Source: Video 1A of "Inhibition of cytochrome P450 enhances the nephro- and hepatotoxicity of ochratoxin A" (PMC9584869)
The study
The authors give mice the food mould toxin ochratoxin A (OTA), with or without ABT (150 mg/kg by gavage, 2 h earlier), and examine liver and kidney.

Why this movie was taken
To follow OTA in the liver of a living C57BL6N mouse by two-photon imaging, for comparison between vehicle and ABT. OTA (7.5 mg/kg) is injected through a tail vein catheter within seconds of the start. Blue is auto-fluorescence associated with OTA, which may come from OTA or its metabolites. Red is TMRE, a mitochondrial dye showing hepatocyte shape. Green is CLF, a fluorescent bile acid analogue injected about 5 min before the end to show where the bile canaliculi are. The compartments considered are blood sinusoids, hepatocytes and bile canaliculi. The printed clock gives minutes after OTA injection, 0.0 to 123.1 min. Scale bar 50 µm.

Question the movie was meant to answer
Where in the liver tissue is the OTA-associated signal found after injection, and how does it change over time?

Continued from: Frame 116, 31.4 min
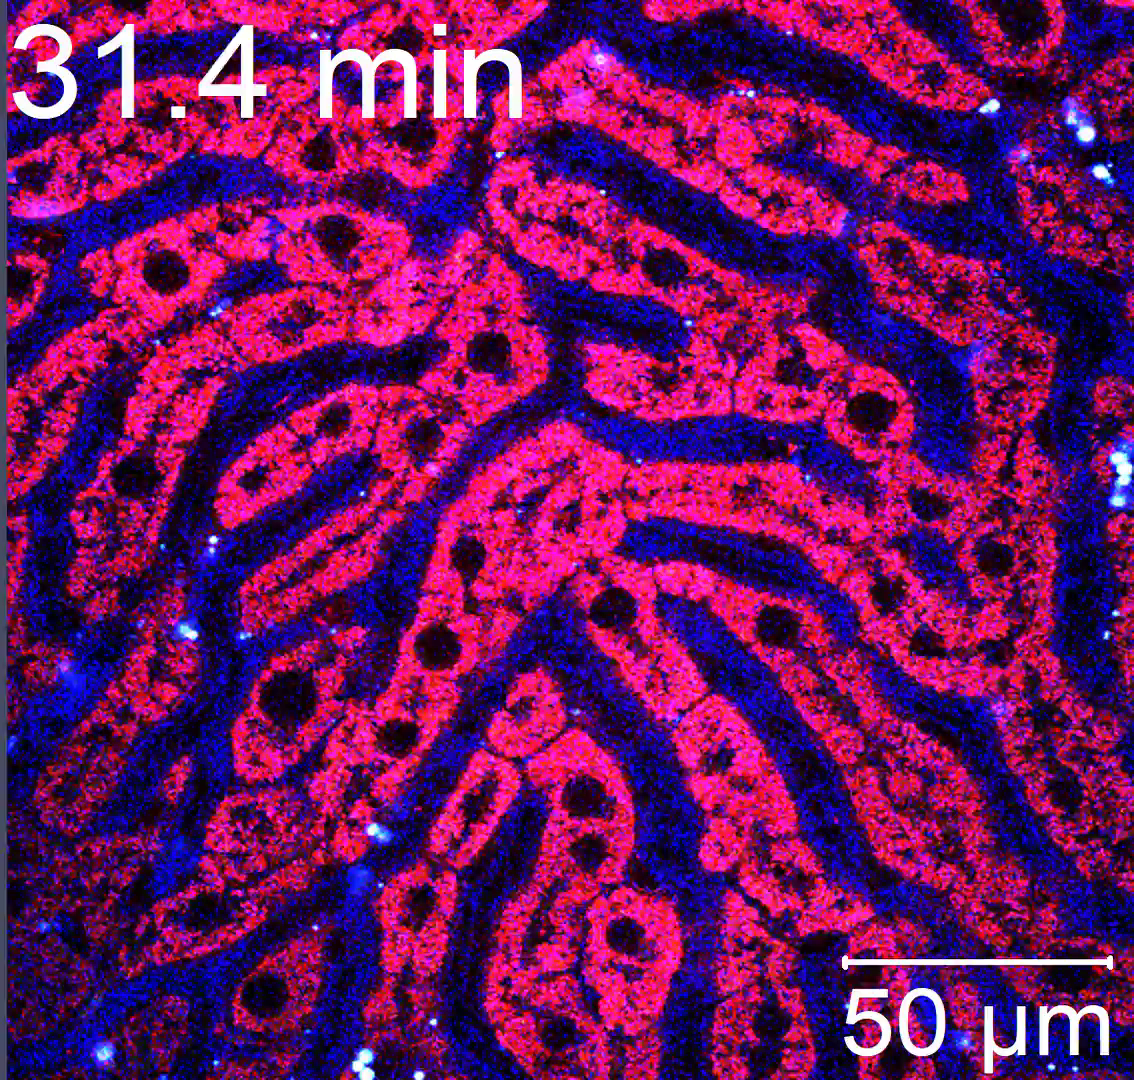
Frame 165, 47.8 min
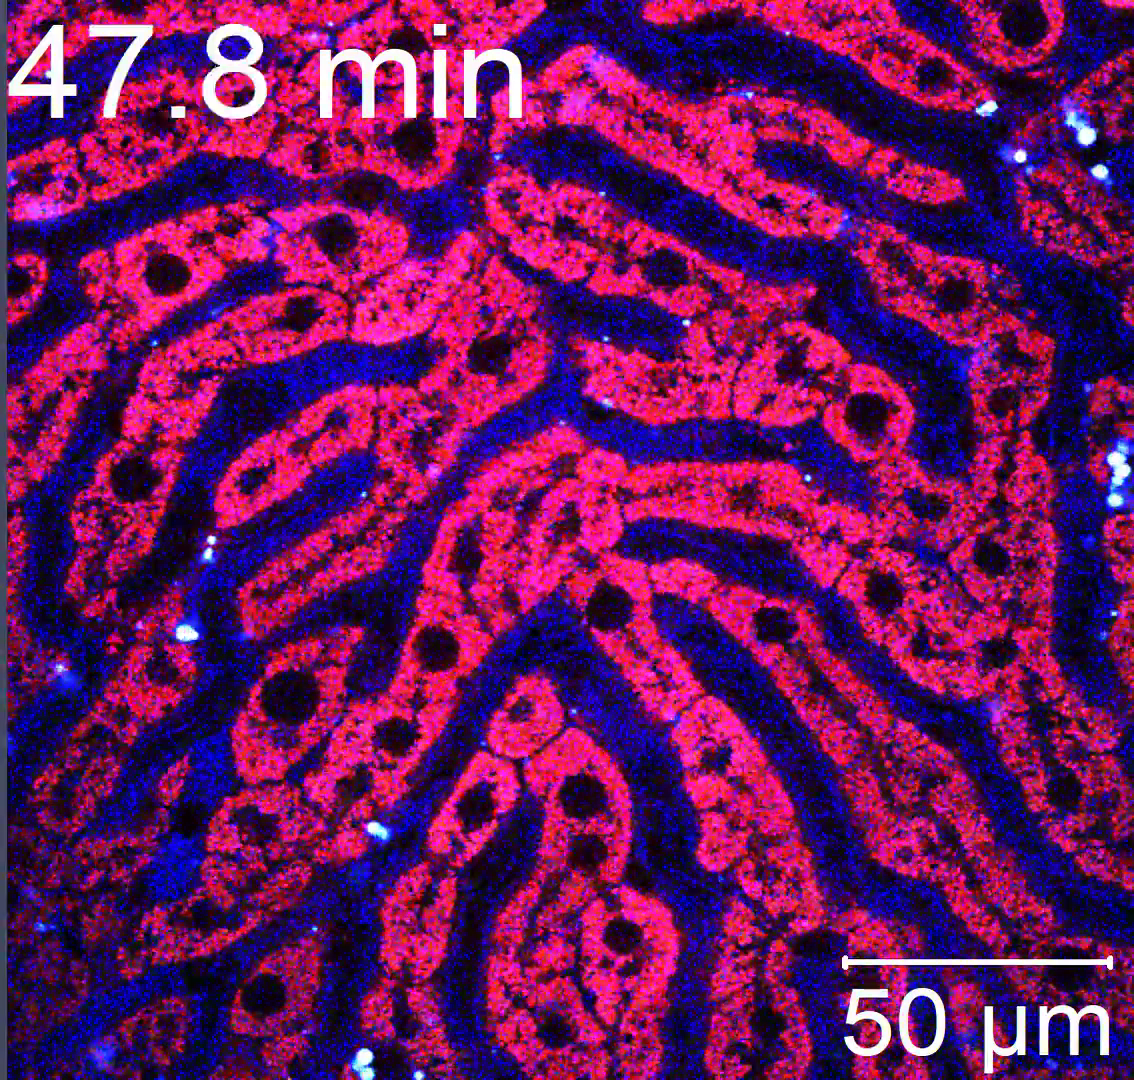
Blood remains the main visible store of OTA at 47.8 min, with little uniform decline beyond the fluctuation of individual sinusoids. Plasma and red cells still share these channels unevenly: the curved sinusoid left of centre kept a dark core through 45.1 min, yet by 47.8 min its inner end is labelled almost across its width while its outer limb is much darker. Uneven red-cell distribution at branches probably explains this contrast, since toxin uptake should not switch so locally.

Hepatocytes keep their TMRE and dark nuclei and show no secure cytoplasmic OTA gain. Their CLF-channel signal keeps climbing without CLF, now about 70% above its level at 0.7 min, in the same fine pattern as TMRE. It is therefore probably mitochondrial: oxidised flavins or a blue-shifted TMRE product fit best. Slow OTA entry may still be occurring, with albumin limiting free toxin. A short OTA-positive seam between two hepatocytes at upper left was already present at 31.4 min; it is probably a narrow sinusoidal or perisinusoidal recess, though a canaliculus cannot be excluded. Other cell borders stay dark, so no OTA-rich canalicular network has appeared.

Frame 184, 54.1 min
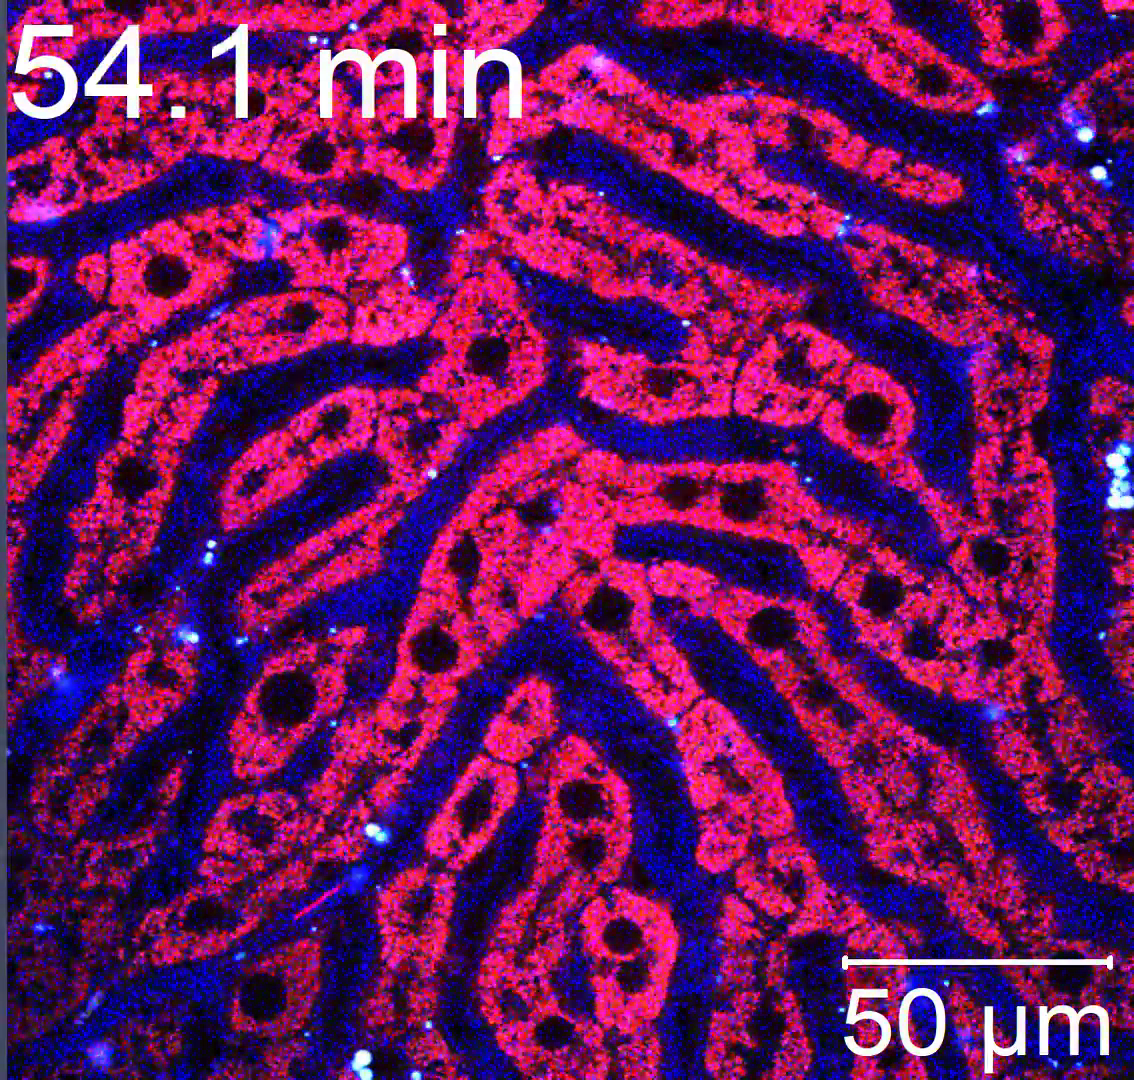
Blood is still carrying most of the visible OTA at 54.1 min, and flow keeps redistributing it locally. The inner end of the curved sinusoid left of centre, labelled almost across its width at 47.8 min, has had a dark core again since about 51 min. Meanwhile a neighbouring channel nearer the centre, dark through about 52 min, has become strongly labelled. Such opposite changes in adjacent channels fit shifting red-cell content better than clearance. A thin TMRE-positive streak along a lower-left sinusoid is probably another passing leukocyte or platelet, further evidence of flow.

Hepatocytes retain TMRE and show no secure OTA gain. The seam between two upper-left hepatocytes looks more compact and brighter, and faint OTA-positive patches appear within plates, but new nuclei show that the depth has shifted, so probably perisinusoidal recesses have come into view. Most hepatocyte borders stay dark, so biliary export remains undetected.

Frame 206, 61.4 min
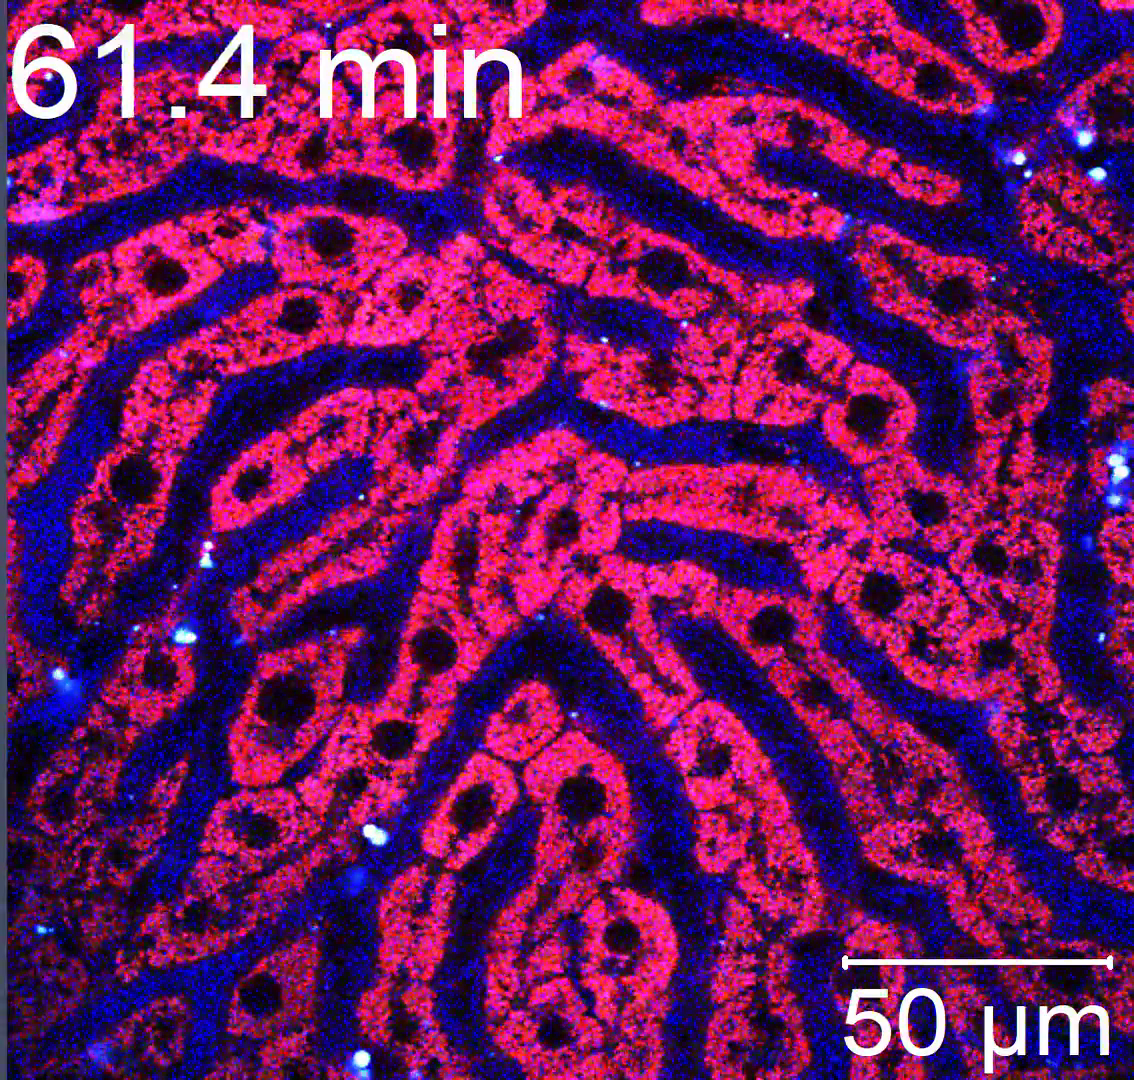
Blood still holds most of the visible OTA at 61.4 min, but the network as a whole has begun to lose it: in matched planes the signal above the pre-injection level is about a tenth below the early plateau. Slow transfer to tissues and excretion could both contribute. Flow keeps changing its local distribution. The channel near the centre that was strongly labelled at 54.1 min has dark streaks by 60.1 min, whereas the outer curved sinusoid on the left has become better labelled. Such opposite changes again fit shifting red-cell content. TMRE-positive streaks in the right-edge sinusoid at 55.4 min, and a small rounded body within a lower central sinusoid at 56.4 min, are probably passing leukocytes, the rounded one perhaps slowing there briefly.

The upper-left seam stays bright through 60.1 min but fades at 61.4 min, when a depth shift also brings different nuclei into view. That favours a fixed structure leaving the plane over progressive biliary accumulation or emptying. Newly visible hepatocyte borders remain dark, and hepatocytes keep most of their TMRE without a secure OTA gain, so neither uptake nor canalicular export is yet demonstrable.

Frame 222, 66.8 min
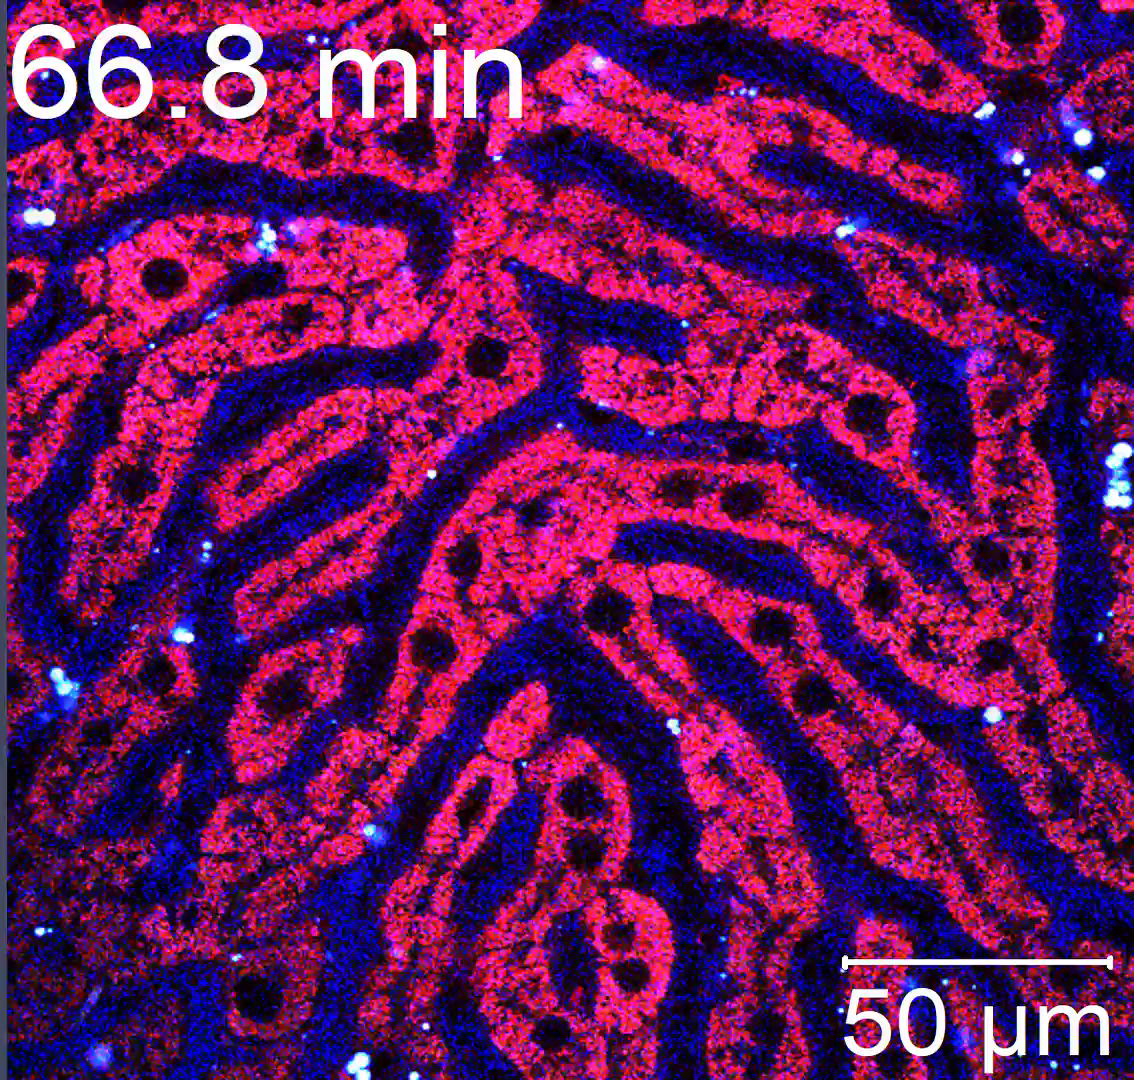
Blood remains the main visible store of OTA at 66.8 min, and hepatocytes have not demonstrably changed how they handle it. From 61.4 to 65.8 min the sinusoids stay labelled, with only local fluctuation in their dark, probably red-cell-rich cores. Many then look dimmer at 66.8 min, but the depth shifts at the same moment: the central sinusoid again reads as a broad continuous channel and different nuclei appear, so this is not secure evidence of clearance.

The same shift brings intense wall-associated spots back into view, including a cluster between hepatocytes at upper left, close to where the OTA-positive seam lay. A stellate or Kupffer cell in a perisinusoidal recess could therefore have contributed to that seam, making biliary OTA a still less likely explanation.

Several plates now show a TMRE-poor line midway between sinusoids, as expected for canaliculi, yet without clear OTA enrichment. TMRE retention indicates that hepatocyte mitochondria remain polarised after more than an hour of exposure.

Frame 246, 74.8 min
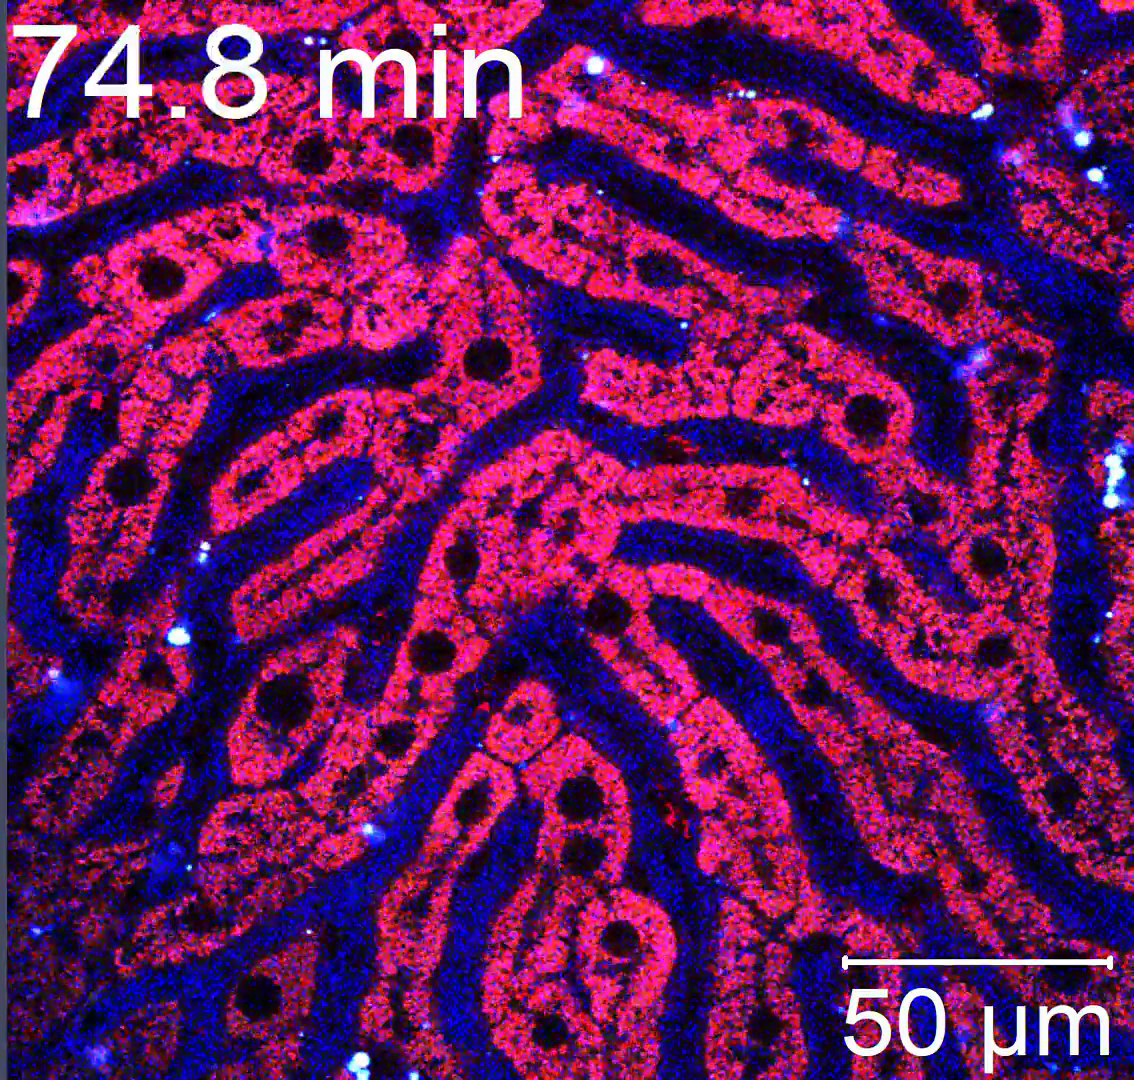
Blood remains OTA's main visible compartment at 74.8 min. Most sinusoids are labelled at least as strongly as at 66.8 min, so the dimming then was not lasting clearance. Dark, probably red-cell-rich cores still shift: the sinusoid fork in the lower centre darkens at 72.1 min and is better labelled again by 74.8 min.

Small TMRE-positive bodies appear repeatedly in that fork and its right branch, and at 72.1 min one forms a ring, as expected of a leukocyte whose polarised mitochondria surround an unstained nucleus. Their changing positions suggest passage or slow crawling rather than firm arrest, though single cells cannot be followed. A few such cells are normal here and do not show inflammation.

Hepatocytes keep their TMRE, and the newly visible nuclei reflect depth. Sharp borders where neighbours meet stay dark apart from tiny spots, so biliary OTA is still undetected. At the upper-left seam, the intense spots have given way to a diffuse OTA-channel patch, consistent with a perisinusoidal cell or recess there.

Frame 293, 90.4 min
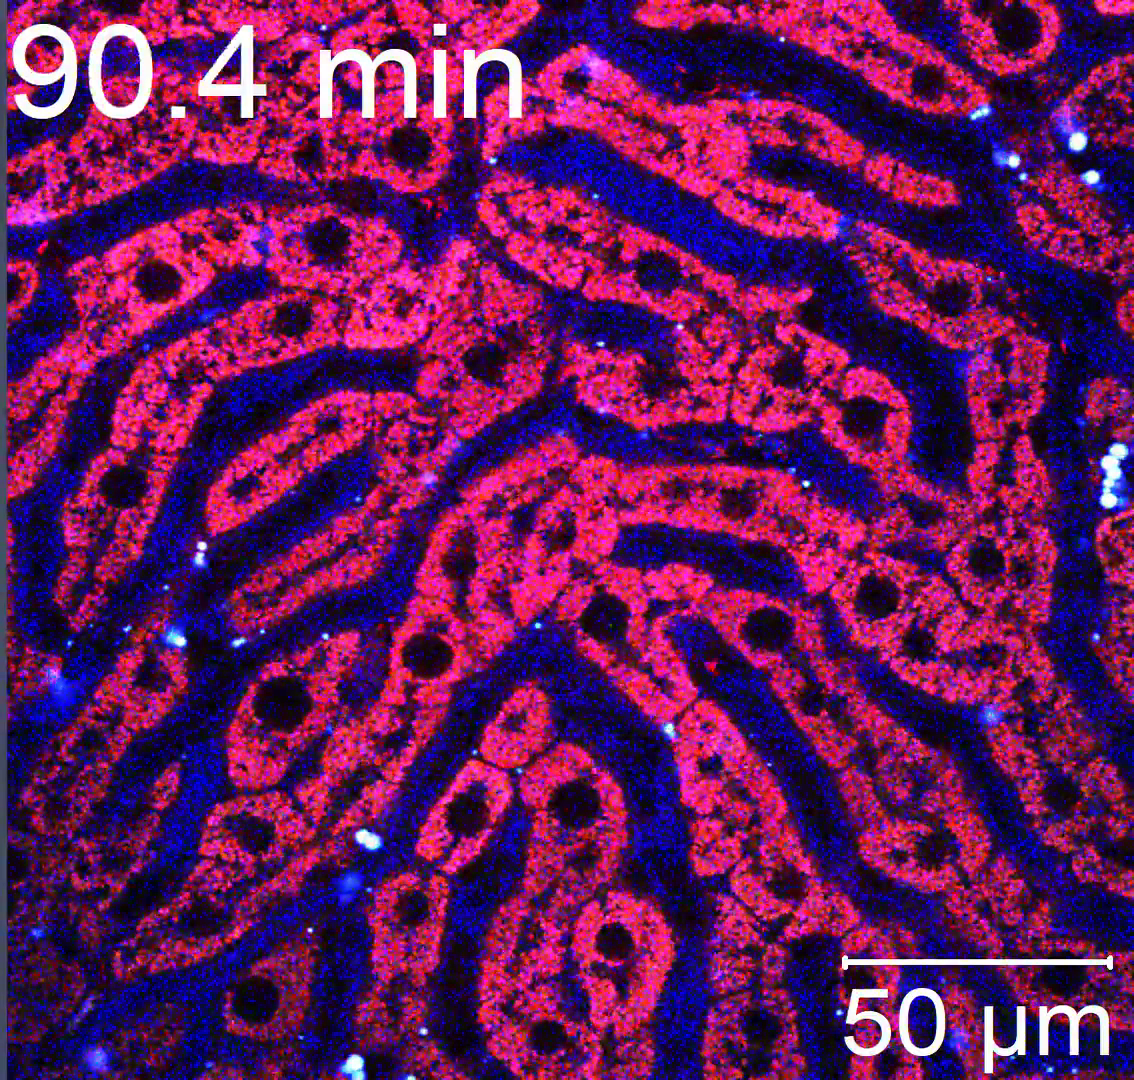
Blood keeps most of the visible OTA through 90.4 min, with no consistent network-wide loss since 74.8 min, although it stays about a fifth below the early plateau. Such persistence fits tight albumin binding and the slow plasma clearance of OTA in mice, whose half-life after oral dosing is about 40 h (PMC9525345). Flow still redistributes the signal locally: part of the broad upper sinusoid, dark-cored at 74.8 min, is labelled almost across its width at 90.4 min, probably as packed red cells give way to plasma. Small TMRE-positive bodies, probably leukocytes, recur in the lower central fork through about 86 min.

A large hepatocyte nucleus near the centre shrinks from view at 80.1 min, returns by 82.4 min and recedes again from 87.8 min, so the tissue is moving in depth rather than the cell changing. The upper-left OTA-channel patch stays confined to its seam, further evidence against a spreading canalicular signal. Hepatocytes show no secure OTA gain and their mutual borders stay largely dark. Their CLF-channel signal has doubled without CLF, while TMRE has fallen slightly; conversion or fading of some dye, or a modest fall in membrane potential, could explain the latter.

